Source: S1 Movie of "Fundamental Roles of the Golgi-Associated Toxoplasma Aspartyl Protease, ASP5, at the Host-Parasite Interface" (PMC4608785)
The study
The authors delete the gene for ASP5 in T. gondii, a single-celled parasite that multiplies inside host cells within a membrane-bound vacuole (the parasitophorous vacuole), and compare mutant with parental parasites at each step of the cycle of invasion, growth and exit.

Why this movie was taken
It belongs to the part on egress, the step in which parasites leave the vacuole and the host cell. The parasites lack ASP5; the caption does not say which knockout strain is shown. Parasites were routinely grown in human foreskin fibroblasts, the likely host cells here. The text links the movie to spontaneous egress; no inducing drug is mentioned in the caption. It is a single grey-scale transmitted-light view, with no fluorescent marker. White arrows are the authors' pointers to parasite-containing areas; N marks a host-cell nucleus. The recording covers 40 s in 146 frames (about 0.3 s apart if evenly spaced). No clock or scale bar is visible in the frames supplied.

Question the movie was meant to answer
How do parasites without ASP5 behave during egress from the host cell?

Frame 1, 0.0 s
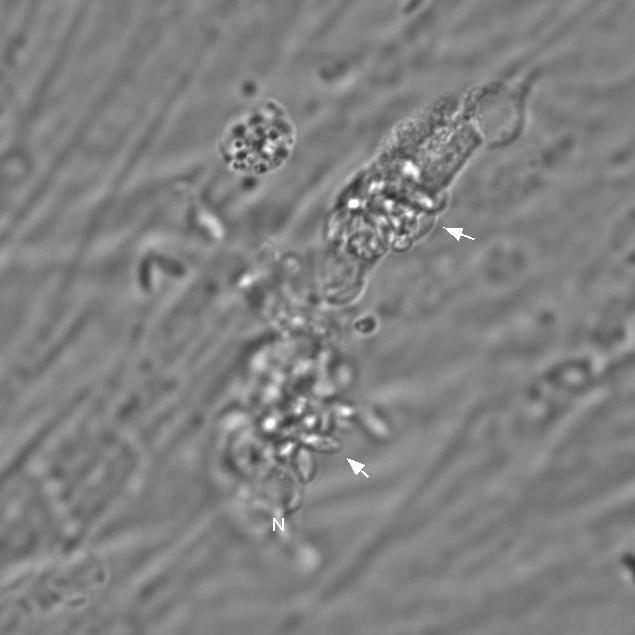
Toxoplasma tachyzoites divide inside a parasitophorous vacuole within a host cell, here probably a fibroblast in the stretched, streaky monolayer. In normal egress, known from other work, parasite calcium rises, micronemes secrete the perforin-like protein PLP1 to weaken the vacuole membrane, and the actomyosin motor drives the parasites out by gliding. ASP5 is a Golgi protease that processes many dense-granule proteins, including effectors sent beyond the vacuole into the host cell. It is not part of the motor, so the movie asks whether losing it alters how parasites break out and disperse.

Egress, or host breakdown around the parasites, already seems under way. In the upper infected cell, refractile parasites remain packed at one end of a contracted, granular host body with bulging, clear membrane at its tips, suggesting a damaged host that still holds its parasites together. The lower group is looser: individual spindle-shaped tachyzoites splay outward beside the host nucleus (N), and one lies apart at the margin, so confinement there has probably failed. Without a membrane marker, I cannot tell whether the vacuole, the host plasma membrane or both have ruptured, and one frame cannot show whether these parasites are motile.

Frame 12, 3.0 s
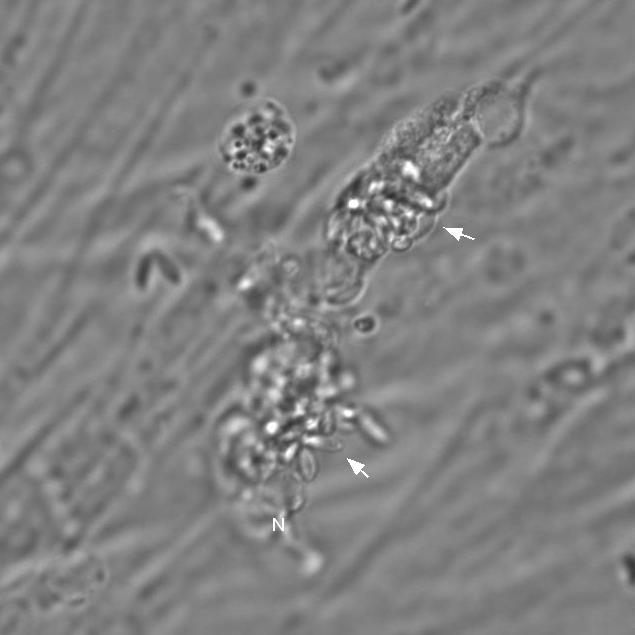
Over these three seconds, the parasites neither burst out nor disperse. From other work, gliding tachyzoites travel at roughly 1-3 µm/s, so an active one could have moved about half a body length or more. In the upper infected cell, the packed parasites and the bulging host membrane hold still, so either their motor is not engaged or they are still confined.

The lower group shifts slightly. The splayed parasites and the strand beyond the host nucleus move only a small fraction of a parasite length, and the outlying parasite becomes sharper while the upper cell's focus stays the same. This is probably the damaged, loosely anchored host body swaying or tilting, although parasites pushing inside it could also rock it.

Away from the host cells, two slender bodies joined in a V, possibly tachyzoites still attached at one end, gradually swing while staying together. Passive tumbling explains this as well as motility does.

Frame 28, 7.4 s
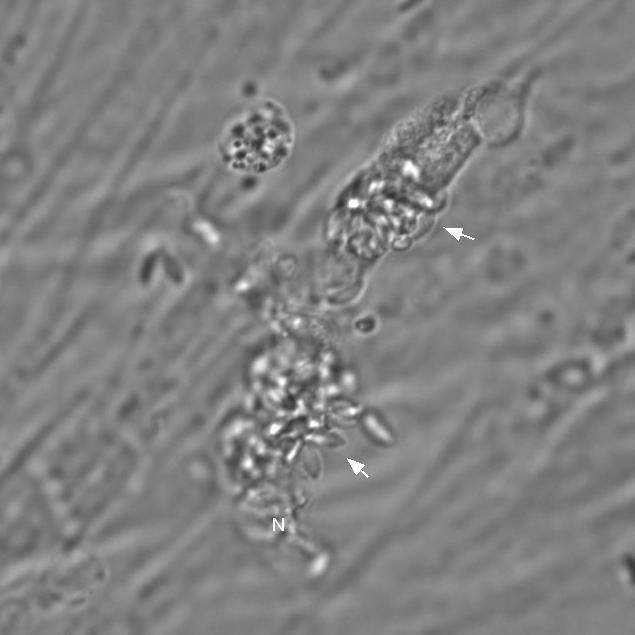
The lower parasite group still behaves as one loosely anchored mass, with no parasite gliding away. Over these 4.4 s the splayed tachyzoites, the outlying one and the strand beyond the host nucleus (N) drift slowly in the same direction. The strand's tip moves most, while the part nearest the upper cell hardly shifts. That pattern suggests the damaged host remnant is swinging about a remaining attachment, which favours the earlier idea of passive sway. The outlying parasite moves only a small fraction of its length, much less than sustained gliding would carry it.

The tachyzoite nearest the lower arrow now shows its full spindle outline, while its neighbour tilts slightly and fades. Slight individual flexing is possible, but tilting through the focal plane could explain both.

In the upper infected cell, the parasites remain packed and its bulging membrane keeps its shape, so egress there has not visibly advanced. The V-shaped pair drifts slightly but stays joined, giving no clear sign of active motility.

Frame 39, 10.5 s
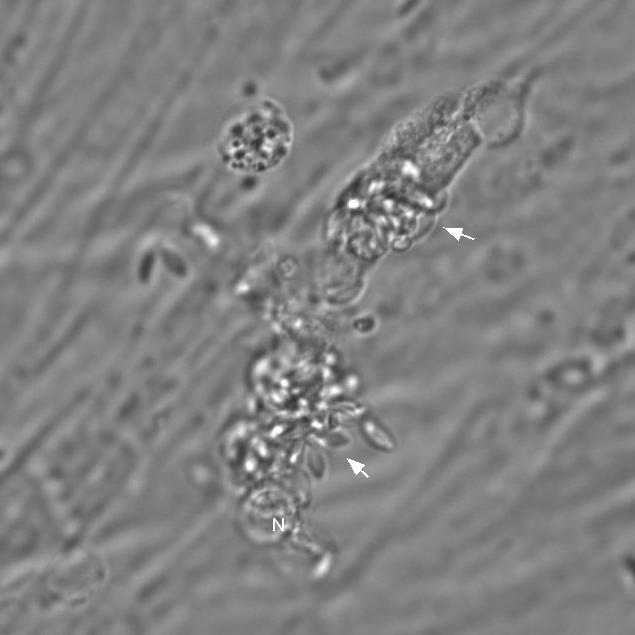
The lower parasite mass keeps tilting as one body, and still no tachyzoite glides out of it. The host nucleus (N) comes into focus as a rounded, sharply bounded body while the outlying tachyzoite's outline also sharpens. Since the upper infected cell's focus holds, the lower host remnant is probably rolling or shifting in depth on its loose attachment. The round nuclear outline suggests the nucleus has outlasted the disruption of the cell around it.

Among the splayed parasites, the one nearest the lower arrow gradually shortens and darkens, and its lower neighbour darkens and swings slightly outward. These changes are gradual, so passive tilting explains them, though weak flexing by individual parasites remains possible.

The upper parasites stay packed within the unchanged, bulging host body. The V-shaped pair opens, with a gap now visible near its apex, so its members may be only loosely attached or may have separated; neither travels away.

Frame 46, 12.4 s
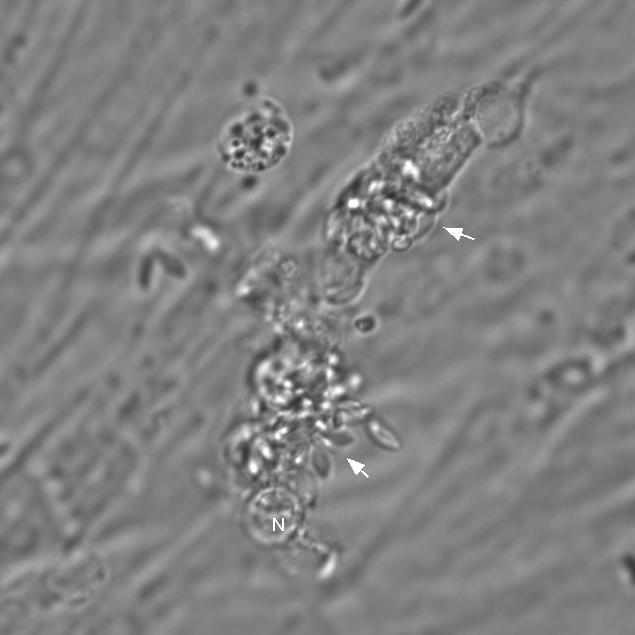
The lower parasites are still carried along with the host remnant rather than leaving it. Over these two seconds, the outlying tachyzoite, the splayed parasites near the lower arrow, the host nucleus (N) and the strand beyond it shift slowly the same way by similar small amounts, while the debris nearer the upper cell moves less. A nucleus cannot glide, so its matching movement strengthens the case for passive swinging about an attachment. The nucleus also shows a more complete, sharp rim, consistent with continued tilting into focus and with an intact nuclear envelope.

The splayed tachyzoites keep roughly the same arrangement, so any flexing of their own is too slight to separate from tilt. Their exposed position without dispersal suggests that they are still held at one end or that their motor is not engaged.

In the upper host cell, the parasites stay packed. The V-shaped pair's apex gap closes again, so the gap I noted at 10.5 s probably reflected tilt or flexible contact rather than lasting separation.

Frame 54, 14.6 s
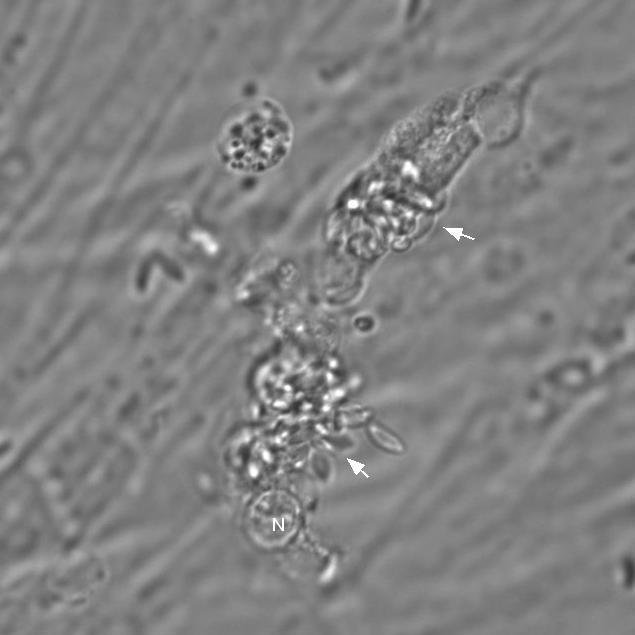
The host remnant now slides as well as swings, carrying its parasites away from the upper cell, and none begins sustained gliding. Over 2.2 s the host nucleus (N), the strand beyond it, the parasite cluster and even the debris toward the upper cell all shift together along the remnant's length, by about 7% of the nucleus's diameter. That debris barely moved while the strand was swinging, so a swing about one fixed point no longer accounts for everything; the attachment is probably stretching or slipping.

The outlying tachyzoite's tip edges outward, roughly along its long axis, by about a tenth of its length, which is little more than the remnant itself moves. A neighbouring tachyzoite behind it also shows a clearer outline, consistent with tilt. A weak push by the parasite is possible, but taking a tachyzoite as about 7 µm long, the tip moves at only about 0.3 µm/s, roughly half the mean speed measured for gliding in a gel (PMC3906025), and much of that is shared with the host.

The splayed tachyzoites near the lower arrow keep their arrangement, without clear independent bending. In the upper cell, the parasites stay packed behind unchanged host blebs. The V-shaped pair drifts slightly and stays joined.

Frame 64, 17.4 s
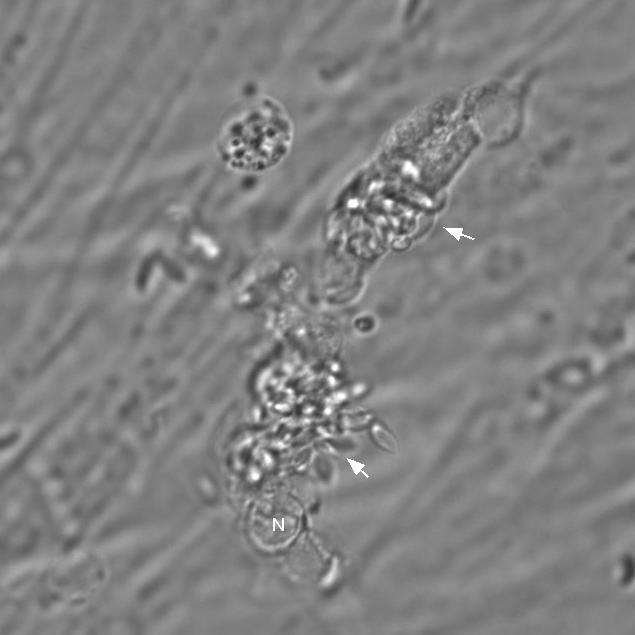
The outlying tachyzoite is pivoting on its attachment to the lower mass, not gliding away. Its inner end shifts slightly with the host remnant while its free tip draws back and swings to a steeper angle, so it gradually looks about a fifth shorter. Tachyzoites keep a fairly fixed length because microtubules stiffen their cortex, so true contraction is unlikely and the parasite is probably tipping out of the focal plane. The retreat of its tip weakens the idea of a forward push I raised at 14.6 s, though slow active flexing could also contribute to the pivot.

The host nucleus (N), the splayed parasites and the strand drift slightly together. The strand now appears joined to the nuclear region by a thin, clear web, probably leftover host membrane or cytoplasm. On the outer edge of the mass, a refractile body, possibly another tachyzoite, becomes longer and brighter without leaving, again consistent with rolling.

The upper parasites remain packed, and the V-shaped pair stays joined.

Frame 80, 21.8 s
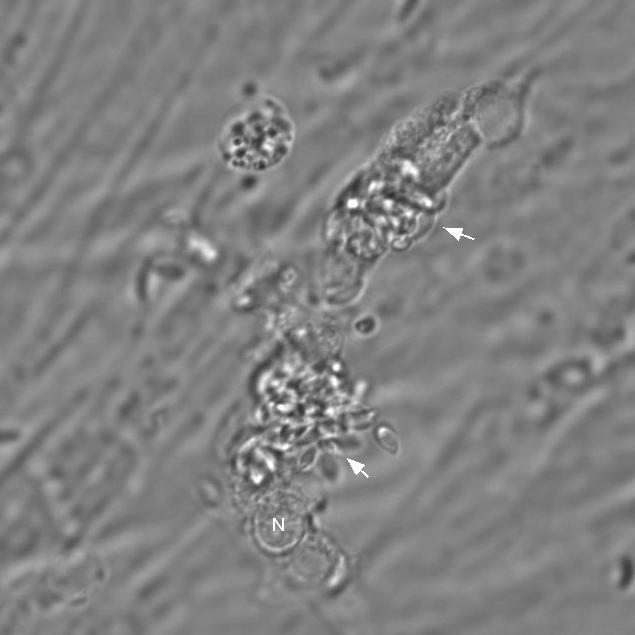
The lower host remnant keeps rolling on its attachment and carries its parasites with it, still without egress by gliding. The host nucleus (N) and the parasite cluster beside it drift the same way by roughly a tenth of the nucleus's diameter. Another spindle-shaped tachyzoite sharpens near the lower arrow. Beyond the nucleus, the web I described at 17.4 s now shows as a rounded, clear sac with the strand along its edge, so it is probably a host membrane bleb turning into view, though swelling is possible.

The outlying tachyzoite looks shorter and rounder, consistent with further tipping. A clearer gap separates it from its neighbour, so its attachment may be loosening, but it advances only slightly.

The V-shaped pair turns more noticeably: both arms rotate in the same sense, one farther than the other, and the pair hardly travels. This again fits passive tumbling with a flexible contact, although active flexing is not excluded. The parasites in the upper cell stay packed.

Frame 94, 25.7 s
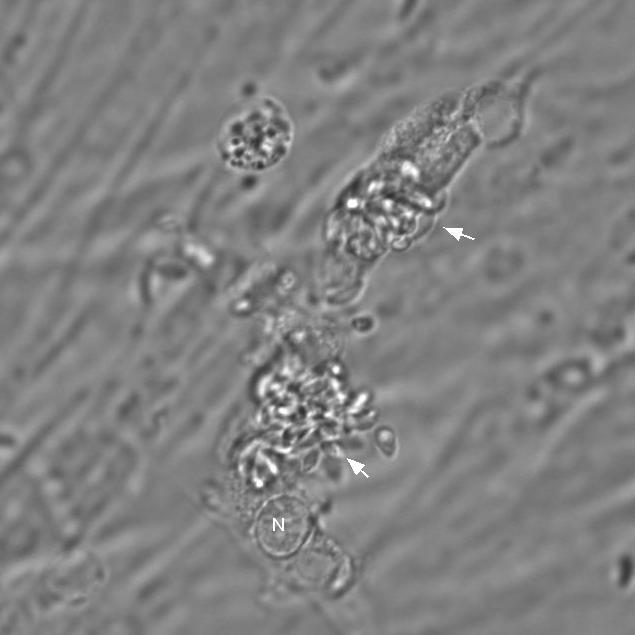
The damaged host remnant keeps rolling, turning its parasites through the focal plane, and still none glides away in almost four seconds. The host nucleus (N) shifts by about a tenth of its diameter and now shows a complete, sharp outline, further evidence that its envelope has outlasted the cell's breakdown. Along the outer edge, the refractile body I noted at 17.4 s gradually resolves into a longer rod, and its neighbour stands out more clearly. Both are probably tachyzoites projecting from the mass, while those near the lower arrow blur.

The outlying tachyzoite swings steeper and looks rounder, as expected if it is tipping toward an end-on view. It makes no net advance and the gap to its neighbour does not clearly widen, so the loosening I suggested at 21.8 s gains no support. Slow active pivoting remains possible, but it is not producing escape.

The upper parasites stay packed, and the V-shaped pair shifts only slightly, still together.

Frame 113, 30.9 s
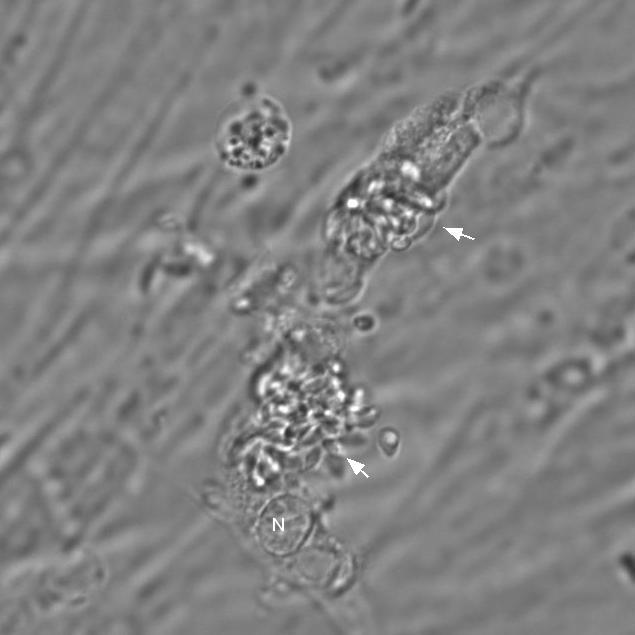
The host remnant's slide pauses, and still no tachyzoite glides away. Over these five seconds the nucleus (N), the parasite cluster and the debris toward the upper cell stop advancing away from that cell and edge back slightly, the nucleus moving less than a twentieth of its diameter overall.

While the remnant is nearly still, the outlying tachyzoite keeps turning. Its rounded end moves sideways by about a fifth of a parasite length and away from its neighbour, its tapered end hardly moves, and its body swings about 20° further and looks short and upright. It moves about three times as far as the remnant, so it is not simply being carried. Gliding would take it apical end first along its long axis, so this is probably tilting on a loose contact, driven by fluid or thermal motion, although weak active flexing is possible.

On the outer edge of the mass, the rod-like tachyzoite slowly swings upright and looks shorter, while its neighbour keeps nearly the same angle. Continued rolling could make parasites at different tilts turn unequally in view, but this too is a candidate for weak independent flexing. Its base stays in the mass.

Thin folds below the nucleus sharpen, probably leftover host membrane turning into focus. In the V-shaped pair, one arm looks shorter and the other darker, consistent with tumbling. The upper parasites remain packed.

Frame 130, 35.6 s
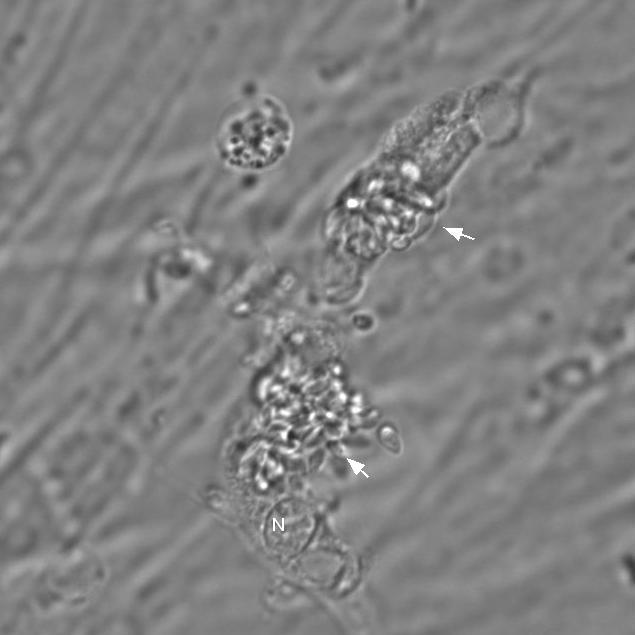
The outlying tachyzoite reverses its turn without leaving, while the host remnant resumes its slide. The tapered end, probably apical, swings outward by about 25°, and the rounded end moves back toward its neighbour, narrowing the gap that had opened. The body therefore turns about its middle rather than on a fixed rear end, and its outline lengthens slightly as it tips back. The nucleus (N) meanwhile shifts about a tenth of its diameter outward, in a direction the parasite's rounded end does not share.

Fluid drag, thermal motion or rolling of a loosely held parasite could do this. In other work, active tachyzoites can twirl upright on their posterior end (PMC3906025) or glide back and forth like a pendulum (PMC11631758), so a reversible swing does not rule out weak motor activity. Here it produces no net escape.

On the edge of the mass, the rod-like tachyzoite and its neighbour look shorter and draw closer together, without detaching. Beyond the nucleus, the host bleb's rounded rim sharpens, consistent with continued rolling.

A refractile rod, possibly another tachyzoite in a different focal plane, drifts toward the V-shaped pair in step with the host remnant and begins to overlap one arm. That arm looks nearly round, partly because it is covered and perhaps also because it tips end-on. The upper parasites stay packed.

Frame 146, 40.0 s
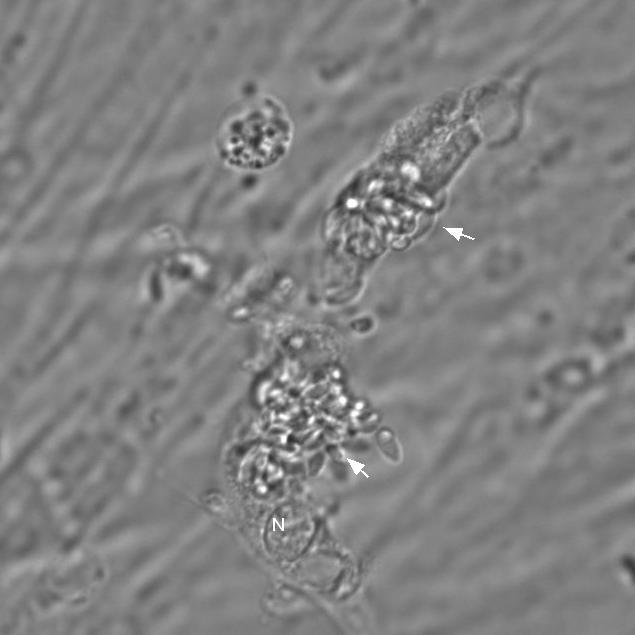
The host remnant slides on and now carries the outlying tachyzoite with it. The nucleus (N) shifts by a little under a tenth of its diameter, and both ends of the parasite move the same way by about a tenth of a parasite length, while its outline lengthens only slightly. Its earlier shortening and swing of more than 50° up to about 31 s, followed by a partial return, look like reversible tilting on a loose hold. A spindle-shaped tachyzoite sharpens near the lower arrow, and the edge parasites change profile.

The refractile rod has drifted nearly a parasite length since 0 s and now partly covers one arm of the V-shaped pair. It has moved in step with the debris throughout, so it belongs to the same drifting material and is not an escaping parasite. The V's two arms still jitter together, and the pair has wandered without direction, as thermal motion would produce. The upper parasites stay packed.

So across 40 s these ASP5-lacking parasites are exposed, or still confined in a collapsed host, yet none disperses by sustained gliding. They may be held by leftover host or vacuole material, by a shared residual body, or by a motor that was never activated. One possible link is LCAT, a dense-granule phospholipase that ASP5 processes (PMC6212819) and that parasites need for efficient egress (PMC5830472); nothing here tests it. The host may also have broken down without a full egress signal. Without parental parasites or the moment of rupture, this movie alone cannot show that losing ASP5 is the cause.

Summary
Toxoplasma tachyzoites normally leave a spent host by rupturing the vacuole and host membranes, then gliding away on their actomyosin motor. This sequence is known from other work; rupture itself is not seen here. At 0 s both marked host cells already look damaged. From 0 to 40 s the upper cell keeps its parasites packed in a contracted body whose membrane blebs barely change. In the lower cell, tachyzoites splay from a collapsed host remnant without leaving it. That remnant swings and rolls, and also slides away from the upper cell, pausing at about 26-31 s before it moves on. Its nucleus comes into focus by 10.5 s, has a nearly complete rim by 25.7 s, and by 40 s has shifted roughly 0.7 of its diameter. The outlying tachyzoite turns and foreshortens from 14.6 s to about 31 s, then partly swings back, with little net advance. A refractile rod drifts nearly a parasite length in step with the remnant. A V-shaped pair of probable tachyzoites wanders and turns without direction, its arms still moving together. No followed parasite glides steadily, and little suggests active motility.

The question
Partly answered. In this recording, parasites without ASP5 stay clustered with the host remnant instead of dispersing. Comparing 0, 10.5, 25.7 and 40 s shows this best: the upper parasites remain packed, while the lower ones tilt and shift with the remnant but none departs. This suggests that host breakdown and parasite dispersal are uncoupled here. The movie does not show whether gliding failed, was never triggered, or was blocked by a tether or surviving membrane. It lacks the moment of rupture, a parental control and a membrane marker, and 40 s is short. It therefore cannot show that ASP5 loss causes the behaviour, or how often it occurs.

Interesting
1. The outlying tachyzoite swings more than 50° between 14.6 and 31 s and then about 25° back by 35.6 s. It turns while the remnant is paused, and both of its ends move, so it is neither simply carried nor fixed by its rear end. Loose contact with thermal or fluid motion is likeliest; weak back-and-forth motor activity is possible. Fairly sure of the swing, unsure of its cause. Label residual-body and vacuole-membrane proteins; add cytochalasin D to test whether parasite actin drives it.

2. The two infected cells differ: one holds its parasites in a stable, blebbed body, while the other has collapsed around splayed parasites. They could be stages of one process or separate outcomes, such as host death without an egress signal. Incomplete membrane breakdown is one idea, since ASP5 processes the egress phospholipase LCAT (PMC6212819, PMC5830472). Fairly sure of the difference, unsure of its meaning. Film for hours with a host-membrane marker, a permeability dye and a parasite calcium sensor, then add ionophore to see whether the parasites can still glide.

3. The host nucleus keeps a continuous outline while the cell around it breaks down, and looks oval by 40 s. Tilt is the likeliest reason for the oval shape; real deformation is possible. Labelled lamin and three-dimensional imaging would distinguish them.

